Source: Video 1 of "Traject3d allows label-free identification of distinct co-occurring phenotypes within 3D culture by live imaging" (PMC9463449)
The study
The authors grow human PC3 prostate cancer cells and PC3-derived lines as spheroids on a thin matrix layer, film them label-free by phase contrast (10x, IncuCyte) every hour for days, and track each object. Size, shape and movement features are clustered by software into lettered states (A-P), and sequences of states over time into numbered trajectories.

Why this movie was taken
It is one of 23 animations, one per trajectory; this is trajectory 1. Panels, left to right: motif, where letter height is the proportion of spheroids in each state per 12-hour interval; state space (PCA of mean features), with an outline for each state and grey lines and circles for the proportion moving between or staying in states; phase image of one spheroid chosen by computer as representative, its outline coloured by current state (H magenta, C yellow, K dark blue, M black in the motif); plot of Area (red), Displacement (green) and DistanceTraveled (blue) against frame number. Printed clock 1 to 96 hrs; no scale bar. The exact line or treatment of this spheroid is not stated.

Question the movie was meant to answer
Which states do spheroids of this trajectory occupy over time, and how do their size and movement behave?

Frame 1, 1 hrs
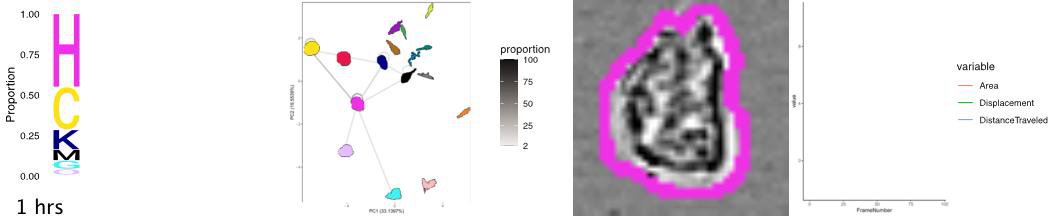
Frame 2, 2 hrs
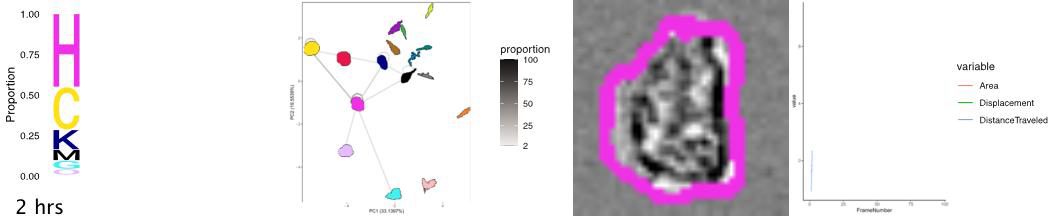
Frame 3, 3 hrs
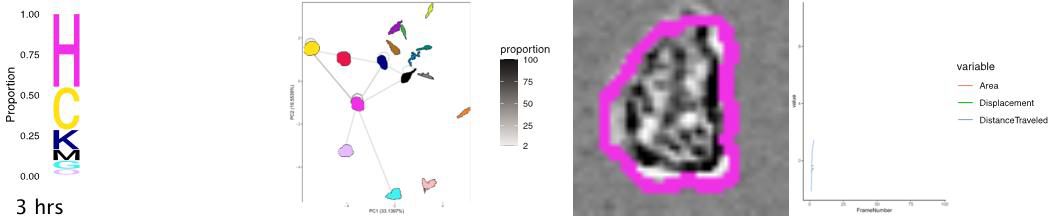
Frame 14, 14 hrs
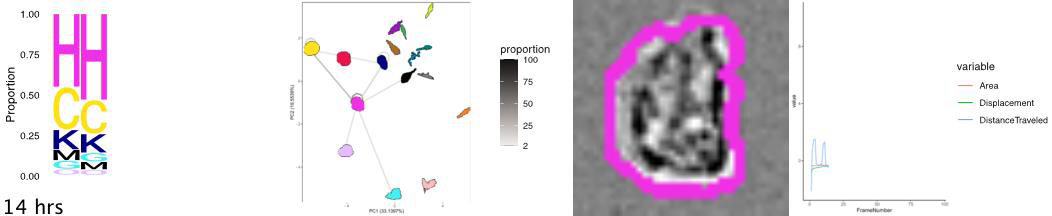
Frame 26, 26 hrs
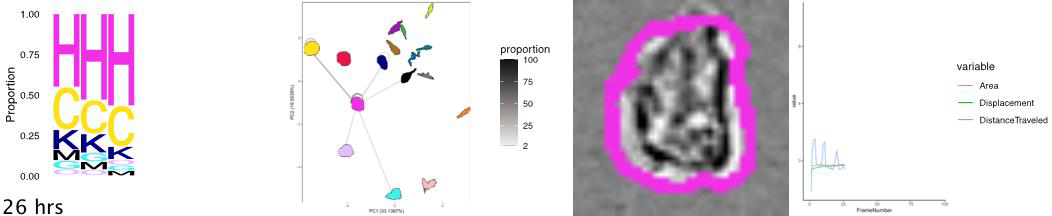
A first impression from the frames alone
The representative PC3-family object keeps one internal pattern for about 87 hours. The two basal bright patches, the dark spot between them, the dark flank and the dark basal edge keep the same arrangement from hour 1 to hour 87, varying mainly in sharpness. Living cells normally move organelles, round up and exchange position within hours, and PC3 monolayers can double in about a day. Such fixity is unexpected for a growing spheroid. It could mean deep quiescence with very stable adhesion, a dead or fixed-like clump, or debris. If the last two are common in state H, part of the apparent stability of this trajectory would not be cell behaviour. The stillness is clear; its cause is not.

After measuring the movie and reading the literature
Trajectory 1's example spheroid is probably not alive
The one object shown as typical of trajectory 1 keeps the same internal pattern, orientation and size for 96 hours, while five of five other example objects change from hour to hour, so it is most likely debris or a dead clump, although no viability test exists.

What cannot be tested comes first: there is no death dye, no nuclear label, no raw field and no second trajectory 1 object. The stillness is measured; its cause is inferred, for one object.

The observation holds, and to hour 96. In a matched central disc the Video 1 interior correlates at 0.93 between frames one hour apart (95 pairs), 0.93 at 48 hours (48 pairs) and 0.92 at 86 hours (10 pairs). One static image explains 92% of interior variance; the leading remainder follows sharpness with almost no memory from hour to hour, which is focus jitter. No rotation was found at five of five frames, and outline area changes by 3%. The frames are not copies. Against perfect stillness, the lower right corner changes in frames 88-96, and the best match falls slightly, from 0.966 to 0.950, at long lags.

Zero of five other objects is still. Their one-hour correlations are 0.36-0.62, falling to 0.36-0.44 by 12 hours, and rotation up to 60 degrees raises the one-hour values only to 0.47-0.71. One of these does not grow (Video 6) and two grow slowly (Videos 4 and 20), so low growth alone does not freeze an interior here. Rolling out of plane cannot be told from internal rearrangement in them, but either is motion that Video 1 lacks. The Video 4 object, which seems to die near hour 87, also keeps changing.

The best reading is an inert object: debris or a matrix fragment, less likely an old dead clump. Its angular outline and weak halo agree. Living quiescence remains possible at about 8%.

The Methods choose the object closest to the hourly consensus of states, which is H-led for most of trajectory 1. An unchanging object fits such a rule well: this one is H in 95 of 96 frames. That mechanism is untested.

The result should not be widened. All ten printed state H examples look like cell clusters and none resembles this object, and trajectory 1 as a group exchanges between H and C. Nothing here shows that state H or trajectory 1 is generally non-living.

The source prints the object at nine times without comment in what I read, and accepts that bubbles and mergers enter. OrBITS already reports that dead organoids are counted in brightfield and that debris gives false positives. What is left is a quality-control note: one representative is probably not a living spheroid, and correlation against lag would detect such objects.

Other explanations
1. Debris, particle or matrix fragment (60%). For: still, no growth, angular, weak halo. Against: mottled, cell-cluster sized (about 30 x 45 um, inferred from the bar).
2. Fixed-like dead clump (30%). For: lumpy, size of a few cells. Against: the Video 4 object, which seems to die at about hour 86-87 (inferred), keeps changing, with 1 h correlations of 0.22-0.48 afterwards. That is a fresh death, so an old corpse is not excluded.
3. Live, quiescent, tightly adherent cluster (about 8%). For: no label excludes it; late corner change. Against: the non-growing V6 object and slow V4 and V20 objects change or turn within 1-3 h; their change is not explained by rotation up to 60 degrees alone at 1 h (0.66-0.71), but out-of-plane rolling cannot be separated from internal rearrangement.
4. Copied frames or display fault (under 1%): focus, outline and specks vary.
5. Mask or registration forcing a high score (about 1%): matched discs give 0.36-0.62 elsewhere and the mirror null gives 0.29.

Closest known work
PMC10060271 (OrBITS, opened): states that dead organoids were still counted by brightfield imaging, corrects with a fluorescent death marker, and lists cellular debris as a source of false positives. Same: inert or dead objects enter label-free object analysis. Differs: patient-derived organoids under drugs, no interior stillness test, not a representative chosen from state sequences.
PMC9463449 (source, opened): shows this object, and accepts that bubbles and merged objects can enter; does not identify it as inert.
PMC8821584 and PMC4888651 and PMC9645660: search entries only, not opened; label-free viability or organoid tracking by other methods.
Left as new: only that this one printed representative is still for 96 h, with a numerical test for it.

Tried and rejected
Wrong-crop view and frame-difference test. Full-circle rotation search: reaches the mirror null, uninformative. Whole-interior correlation had unequal mask sizes and rose at long lags in V2 and V3, so it was repeated with matched discs. Dark-body area too noisy. Blue movement-curve extraction left only 6-38 columns; recurrence of the spikes in Videos 2 and 3 is by eye only. Two already decoded folders (other3, other8) were run in a check but not opened by me and are not counted. My earlier claim that V20 does not grow was wrong: its outline area grows 1.5-fold.

